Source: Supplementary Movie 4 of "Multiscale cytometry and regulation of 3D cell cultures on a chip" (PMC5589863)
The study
The authors build a microfluidic chip that traps about 500 aqueous droplets of cells and agarose in an array of hexagonal wells ("anchors"), lets the cells form spheroids there, and then cultures, stimulates, stains and images them in place. The main cells are H4-II-EC3 rat hepatoma cells; the description of this movie does not restate the cell type.

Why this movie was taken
It documents one step of the protocol. After 24 h at 37 °C, each droplet holds one spheroid in liquid agarose and is surrounded by fluorinated oil. The chip is cooled to 4 °C to gel the agarose, then culture medium is introduced into the chamber to replace the oil. The view is a single greyscale transmitted-light panel of part of the anchor array, with no fluorescent marker. The printed clock is in min:sec and runs from 00:00 to 00:04. There is no scale bar; the anchors are designed with d = 250 µm.

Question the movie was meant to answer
What happens to the gelled droplets and their spheroids while the liquid around them is being exchanged?

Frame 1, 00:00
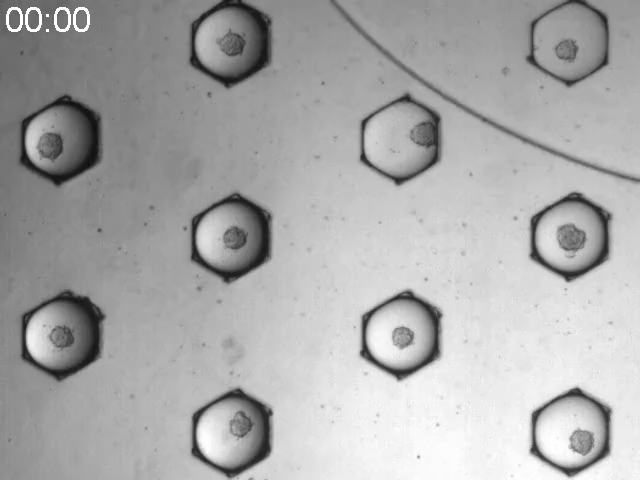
Each well holds a small hepatoma-type tissue, probably H4-II-EC3, that formed when cells settled in liquid agarose and, unable to grip a surface, adhered to one another. In other spheroid cultures, cadherin contacts and actomyosin tension then compact such aggregates. All ten wells in view contain one compact, dark, slightly lumpy spheroid, roughly 80–100 µm across if the wells span 250 µm. A few have loose cells or debris at their margins, probably cells that never joined or were shed.

Until now each spheroid has depended on the nutrients and oxygen within its own drop, plus gas dissolved in the oil. The gelled agarose should now act as a porous scaffold, holding the tissue while letting solutes diffuse through it. The experiment tests whether that grip survives as medium sweeps the oil away.

The exchange is already under way: a curved oil–medium front crosses the array. Most drops still in oil have thick dark rims, where their curved surface refracts light. The well beyond the front has only a thin outline, consistent with gel now in direct contact with medium, and its spheroid is still inside. A well ahead of the front also lacks the thick rim although medium has not reached it, so its drop is probably fuller or flatter than its neighbours. Its spheroid lies against the wall, but one frame cannot show how it came to be there.

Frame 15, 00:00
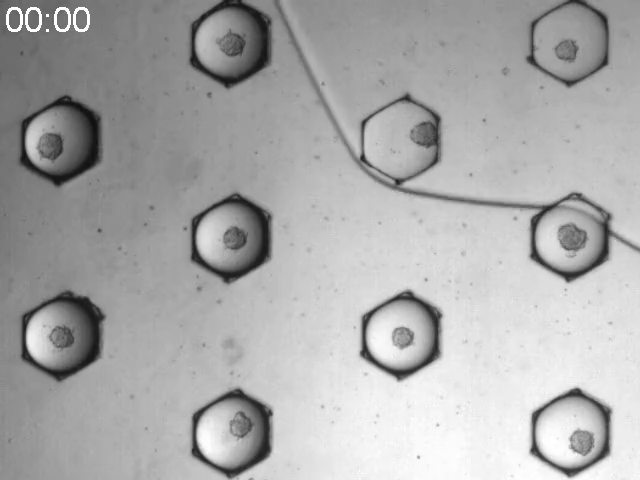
The gelled agarose holds the spheroids in place as medium reaches their drops. The well whose tissue lies against the wall passes from oil into medium, and its spheroid stays within a couple of micrometres of the same spot, with the same lumpy outline. That position therefore predates this passage.

The front catches on this well for about a third of a second, then appears at its far side within about one thirtieth of a second. So sudden a change probably marks the water-rich gel merging with the medium as a last film of oil between them breaks; the authors describe the medium as merging with the solidified beads. The front is then handed to the far edge of the well rather than dragged across the tissue. In the next well medium has replaced oil along one edge, but the gel keeps a rounded boundary, and even the loose material beneath the spheroid stays put. A liquid drop, once merged, would probably mix with the medium.

The cells show no response within this half second. Small nutrients probably need several seconds to diffuse 100 µm through gel.

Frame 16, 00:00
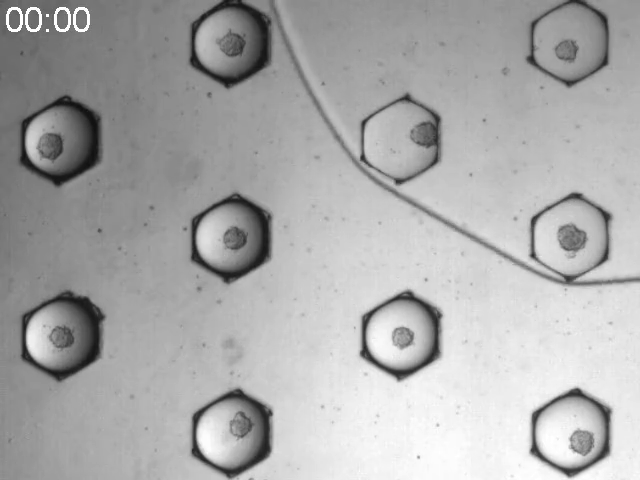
The gel now holds a third spheroid through the complete passage of the oil–medium front, which takes only about one thirtieth of a second. In the well that was only partly crossed, medium has replaced the oil all the way to the far corner, yet the spheroid keeps its position to within a few micrometres, and its notched outline. The small clump beside it also stays put. That clump is the more telling evidence: whether loose cells or debris, it probably has little adhesion to the tissue, so the agarose is likely what restrains it. Shelter inside the well could also help.

The drop's thick rim, its rounded edge and the stretch of front lying over it vanish together, as expected when water-rich gel merges with medium of similar refractive index. The gel's outline can therefore no longer be judged, and its integrity must be inferred from its contents.

The front now bends around this well's last corner while still lingering beside the previous well, so both wells briefly hold it by their far edges. This merging follows the neighbour's almost at once, so the first may have helped trigger the second. Seven spheroids remain under oil. For the three exposed ones, exchange with fresh medium can begin, but no cellular response is visible.

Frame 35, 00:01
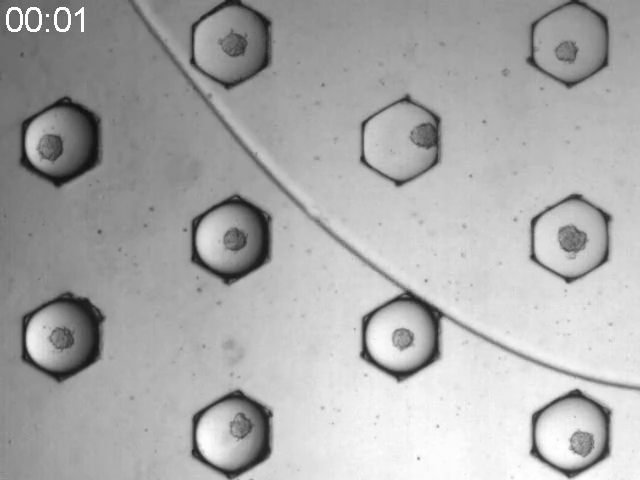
The agarose holds a fourth spheroid through its passage into medium, which is again abrupt. The front pins on one side of this well and bends around it while oil still covers the rest of the drop; the drop's rounded rim stays visible behind the front, so gel and medium have probably not yet merged there. Then within about one thirtieth of a second the rim vanishes and the front lies past the well, probably as the separating oil film breaks.

The spheroid keeps its ragged outline, with the small cells or fragments at its margin still attached. It appears to shift about 10 µm toward the medium while the front bends over the drop, then falls back by about 4 µm when the drop merges. A partial return fits a changing oil–gel lens better than tissue sliding through gel, though elastic flexing of the gel could contribute.

As the front lets go, its far stretch falls back about 35 µm from the next well, probably because capillary pressure redistributes liquid along it. Passage is therefore a series of jerks, and the gel probably takes that brief pull, sparing the cells' contacts.

The three spheroids exposed earlier have not moved while medium lies over them, so retention lasts beyond the front itself, though only for about half a second to a second so far. Six remain under oil; one of these wells now pins the front.

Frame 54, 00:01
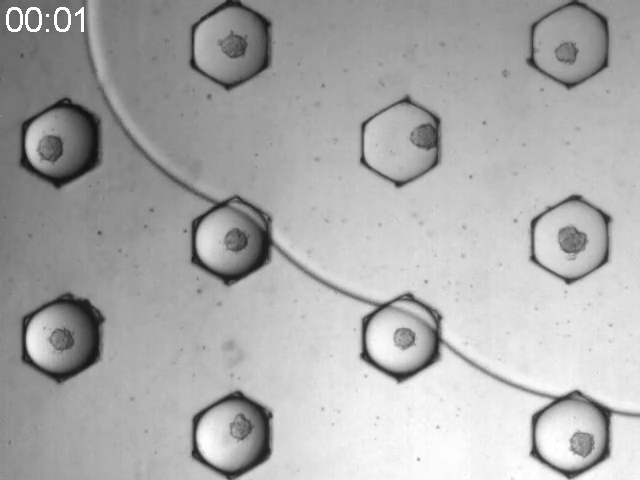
The gelled drops now resist the front at three wells together, and their spheroids stay in their wells with lumpy outlines intact as medium begins to replace oil along one side of each. The front bows toward the oil between wells and lags across each drop, so it looks scalloped, while its free stretch beyond the last contact sweeps ahead. That strengthens the case for pinning at drops or well edges. This passage is a slow creep so far, with no snap.

In the two middle wells the front curves with the drop instead of cutting straight across, and the drop's rounded rim stays visible where medium has already arrived. The agarose therefore probably keeps a firm dome, still separated from the medium by a thin oil film. The spheroids in these two wells appear to shift about 4 and 7 µm toward the medium, as the fourth one did, while those still wholly under oil do not. The shift thus goes with partial cover of the drop, which again suggests a change in the oil–gel lens.

The four fully exposed spheroids stay put with their loose fragments. No cell response is visible, nor expected so soon.

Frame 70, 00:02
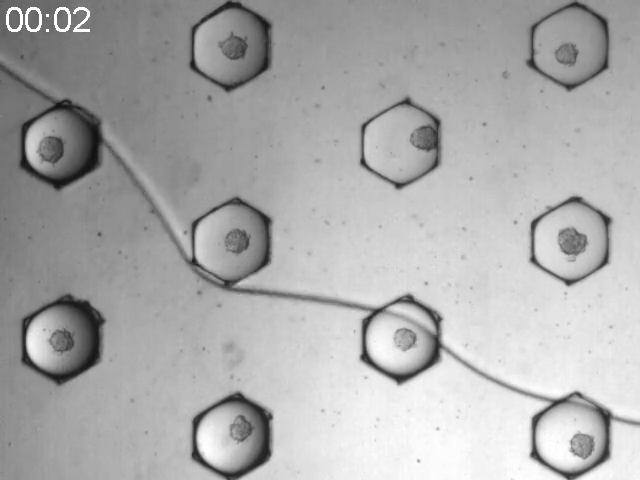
The agarose carries a fifth spheroid through an abrupt entry into medium. For most of the interval the front barely advances across this drop, while its far stretch creeps on until it touches the next well, then swings across that well's near side in about one thirtieth of a second. Something beyond the view, perhaps another drop merging, probably freed it. The pinned drop holds for a further sixth of a second. Then its rim vanishes and the front lies past its far corner, again within about one thirtieth of a second.

That speed, after a long creep, fits an oil film that thins slowly and then breaks, letting gel and medium merge. Related anchored drops, formed in surfactant-laden fluorinated oil, are fused by deliberately destabilising their interface (PMC10165258), so a lasting film is plausible here; pressure building against the pinned front may help to break it.

The spheroid appears to shift a further 4–5 µm toward the medium before the merging but not during it, and the tiny cells or fragments at its margin remain. The gel thus withstands the jerk, and cell–cell contacts show no visible loosening. The neighbouring pinned drops keep their spheroids in place too, so the release does not visibly disturb them.

Five spheroids are now fully in medium. The earlier four remain still, but any nutrient or oxygen exchange stays invisible here.

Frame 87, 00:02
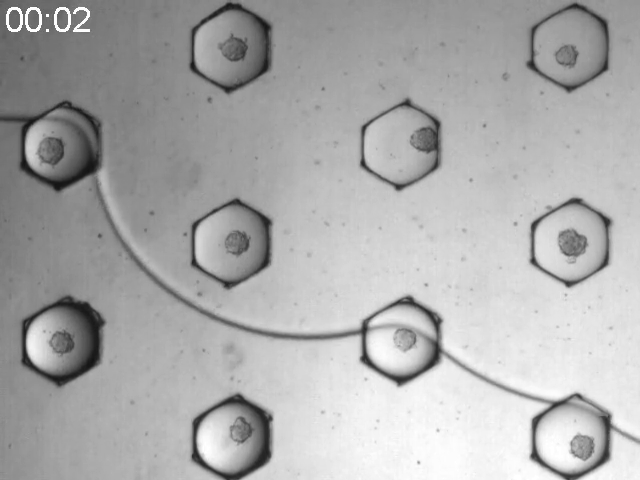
The gel keeps the fifth spheroid in place as the oil–medium front finally breaks free of its well. The front had still been clinging to one corner; it detaches early in the interval, springs into a smooth arc, then creeps and almost stalls before moving again at the end. The tissue keeps its place and ragged outline, so this last tug, as surface tension straightens the front, drags neither gel nor cells out of the well.

The load now falls on three drops that anchor the arc. In the well at the arc's far upper end, medium spreads further over the drop, and the front bends around its rounded dome, as it does in the central pinned well. That strengthens the case for a firm agarose dome, though oil trapped along the well edge could contribute. The upper spheroid stays nearly still. The central one appears to move a further 6 µm toward the medium and to enlarge slightly as the front comes up to it. Real sliding would not enlarge it, so a change in the lens above or below the tissue is likely, though slight flexing of the gel cannot be excluded.

Five spheroids are fully in medium, three partly crossed and two still under oil. None shows visible loosening or a cellular response.

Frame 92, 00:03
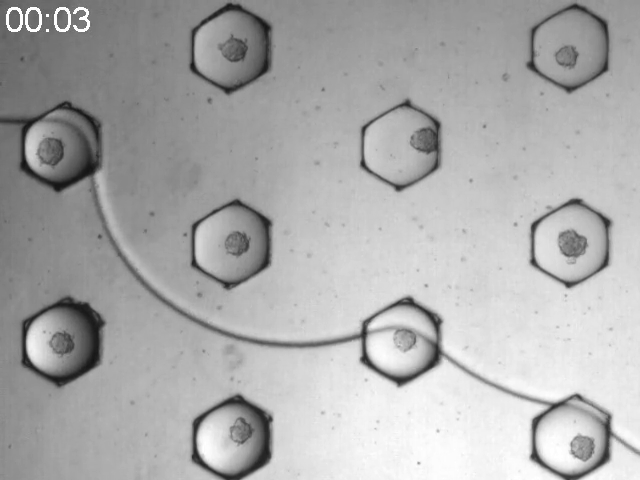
The gel keeps every spheroid in its well while the oil–medium front strains between pinned drops. The front barely moves where it crosses the three drops, but its free span bows about 25 µm further toward the two wells still under oil, most of it in the first tenth of a second, and then slows. The span had almost stalled before this interval, so this is a renewed push rather than relaxation after the fifth well's release. Its source is not in view; perhaps another drop merged elsewhere on the chip, or the inflow pulsed. As the span curves more tightly, surface tension should push back harder, which may explain why it slows again. The span hangs from two drops, the upper one and the central one, while the third anchors the neighbouring span.

The spheroids in those drops keep their lumpy margins and move little more, the central one by about 2 µm, so the pinned front is not visibly dragging tissue along. The fifth spheroid, now behind the front, also stays centred with its ragged edge intact, as do the four exposed earlier. The counts are unchanged, and the cells show no response, as expected over a fraction of a second.

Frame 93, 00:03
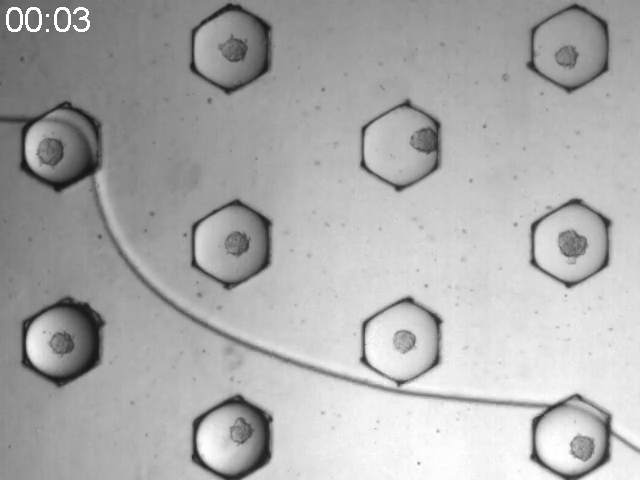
The gel holds a sixth spheroid in its well as the central drop gives way to the medium in about one thirtieth of a second. Medium now covers the whole well, and the front has moved just past its far corner. The drop's rounded rim, which had stayed visible behind the front, disappears at the same moment, so the oil film over the dome has probably broken and let gel and medium merge. The strain of the bowed spans on either side may have helped to break it.

The spheroid keeps its compact, rounded outline, with no cells visibly pulled from its margin. Its image falls back about 7 µm toward its original place and shrinks slightly, undoing much of the apparent shift that built up while the front lay over the drop. That return, just as the curved oil boundary vanishes, is the strongest sign so far that the shifts are mainly optical, although elastic recoil of the gel could also return it.

The two spans have merged into one smoother arc, consistent with surface tension removing the kink at the drop. The arc now hangs from the upper and lower partly crossed drops, where the front has barely moved and both spheroids stay still despite the changed pull.

Six spheroids are fully in medium, two partly crossed and two still under oil. The earlier five remain in place, and no cellular response is visible.

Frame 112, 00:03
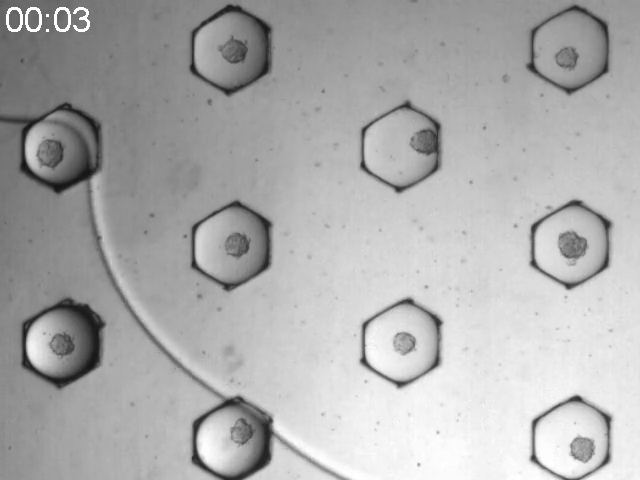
The agarose holds a seventh spheroid in place as another drop merges with the medium. The arc first bulges into the oil and bends around the lower partly crossed drop. About a third of a second after the central drop gave way, medium takes the rest of this well within about one thirtieth of a second, while the spheroid moves by only about 3 µm and keeps its lumpy margin. The sixth release probably hastened this one by shifting load onto the next pin, although the oil film over each drop may also thin and break in its own time.

The freed front sweeps on, then slows as it catches a drop that was still under oil and replaces oil along one side. That drop's notched spheroid shifts by no more than about 3 µm despite the rapid arrival. The upper drop remains the other pin, and its spheroid has not shifted under the changed pull.

Seven spheroids are fully in medium, two partly crossed and one under oil. Even those exposed longest have had only about three to four seconds in view, too short to expect a visible cellular response.

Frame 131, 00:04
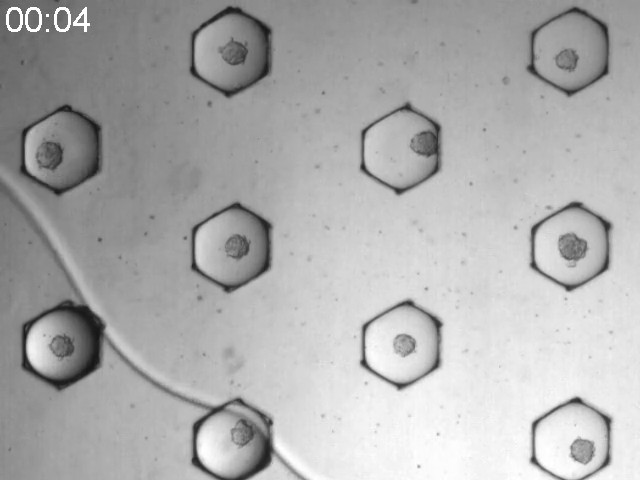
The agarose holds an eighth spheroid in its well as the upper drop, one of the longest-lasting pins, finally merges with the medium. The free span first bows beneath this well and reaches the last oil-covered drop, catching on its corner. Only afterwards does the upper drop give way, and medium covers the rest of the well within about one thirtieth of a second. A new pin therefore did not save the old one. The span had undercut the well, which may have strained the remaining oil, but a film that had thinned for about two seconds could also have broken by itself.

The rounded boundary around this drop vanishes, yet its spheroid stays off-centre with its lumpy margin intact, its image stepping only 3–4 µm. In the lower drop, medium creeps further over the gel and the front nears the notched spheroid, whose image shifts about 4 µm toward the medium, as earlier ones did while their drops were partly covered.

Eight spheroids are fully in medium, one partly crossed and one still under oil, its corner touched by the front. All ten remain in their wells, with no visible cell loss or response.

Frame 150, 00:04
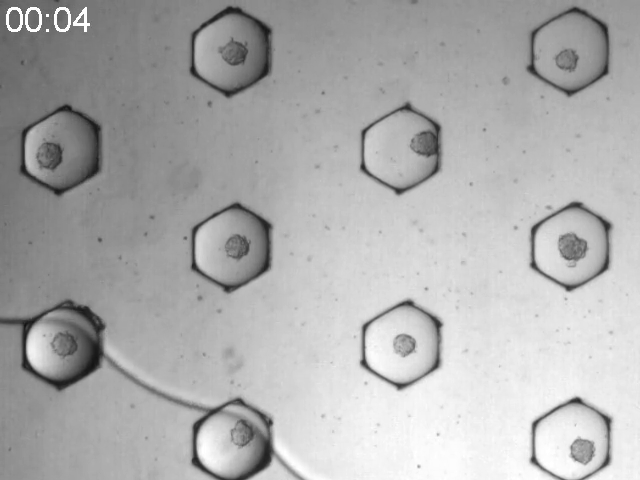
The agarose keeps its rounded dome as medium reaches the last oil-covered drop, so every drop in view has now met the front. Freed from the upper drop, the front swings quickly toward the oil, then slows and creeps over this gel. Its course there curves with the drop while it clings to the far side of the well, so pinning again takes up the motion. Crumpled material on the rim persists after medium covers it, so it is probably gel or debris rather than an oil interface, and it may help hold the front.

The spheroid keeps its fringe of cells or fragments but appears to move several micrometres toward the incoming medium. Loss of part of the oil–gel lens probably explains this, though slight gel movement cannot be excluded.

The lower drop still pins the front beside its unmoved notched spheroid. Eight spheroids are in medium and two partly crossed; all remain in their wells, without visible cell loss or response.

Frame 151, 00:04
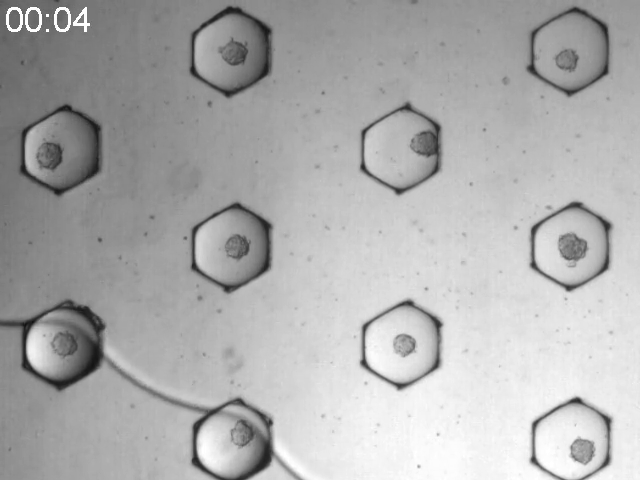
The gel holds its last two partly crossed spheroids in their wells while both drops keep the oil–medium front pinned. Over this last thirtieth of a second the front hardly moves where it crosses the drops, but it still creeps toward the oil by about 6 µm, both in the span between them and in its outer stretch beyond the last-reached well. The driving pressure is therefore not yet balanced, as the front continues the slow advance seen after the upper drop gave way.

In the last-reached well, the spheroid keeps its fringe of cells or fragments intact, and any further shift is too small to judge in so short a step. This moment therefore cannot separate a lens effect from slight gel movement; seeing whether the shift falls back when the drop merges, as it did in the central well, would help.

The eight spheroids in medium also stay in place. All ten have so far kept their wells and their compact form, but the final merging of these two drops is not seen, and no cellular response is visible.

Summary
Rat hepatoma-type cells, probably H4-II-EC3, have formed one compact spheroid per drop. Cooling gels the surrounding agarose, which holds the tissue while letting solutes diffuse through. At 00:00 one well is already in medium and the oil–medium front is sweeping toward the rest. By 00:01 four spheroids are in medium. From 00:01 to 00:02 the front pins on three drops, curving around their probably firm domes, then one drop gives way. During 00:03 two more do so, each release possibly loading the next pin. At 00:04 the upper drop gives way and the front reaches the last oil-covered well. The movie ends with eight spheroids in medium and two partly crossed.

Each of the seven completed passages in view ends within about one thirtieth of a second: the drop's rim, still visible behind the front until then, vanishes and the front lies beyond the well. This fits an oil film that thins and breaks, so that the water-rich gel merges with the medium, as the authors describe. All ten spheroids stay in their wells, compact and lumpy, with their loose fragments largely in place. Solid gel, confined by the well, probably takes the interfacial pull and spares cell–cell contacts. Nutrient and oxygen exchange can begin once a drop merges, but is not visible, and about five seconds is too short to expect a cellular response.

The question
The movie answers it partly. Spheroid retention is clear: the frames at 00:01, 00:02, 00:03 and 00:04 show exposed spheroids still in their wells, relative to well edges (the whole field drifts by about 30 µm). None is seen to be lost or broken apart, including after abrupt merging. For the drops, the rounded boundary persists while the front crosses (00:02, 00:04), supporting a gelled state, but vanishes once they merge with medium. Gel integrity is then inferred from its contents. The last two wells are not seen to finish, the first was exposed before the movie began, and this movie has no ungelled control. The paper's Movie 5 gives a partial one: when a laser melts one gel, its spheroid moves within the well and the medium flow carries it out in a few seconds, so solid gel probably matters for retention. Viability, medium penetration and longer retention remain untested.

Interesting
1. Several spheroids carry loose cells or fragments at their margins. In the paper's Movie 3 an aggregate shrinks to about half its area in 24 h yet still has single cells protruding from its edge, which favours cells not fully compacted in; dying cells being shed remain possible. That fragments exist is fairly certain; their identity is not. Live/dead staining during spheroid formation would distinguish these.

2. One spheroid lies against its wall from 00:00, in a drop with an unusually thin rim under oil; others sit off-centre. Drop shape may steer where cells settle, and the wall may limit nutrient supply on one side. The position is certain; the link to drop shape is a guess from one well. Varying drop volume, then mapping spheroid position and a hypoxia probe, would test it.

3. Five spheroids appear to shift by about 5–17 µm toward the medium while their drops are partly covered. The central one also looks larger, then falls back about 7 µm when its drop merges, and the one in the thin-rimmed drop hardly shifts. A changing oil–gel lens is likelier than gel slip, with moderate confidence, but several micrometres often remain after merging, so slight gel deformation is possible. Beads fixed to the well floor and others embedded in the gel, tracked together, would separate these.

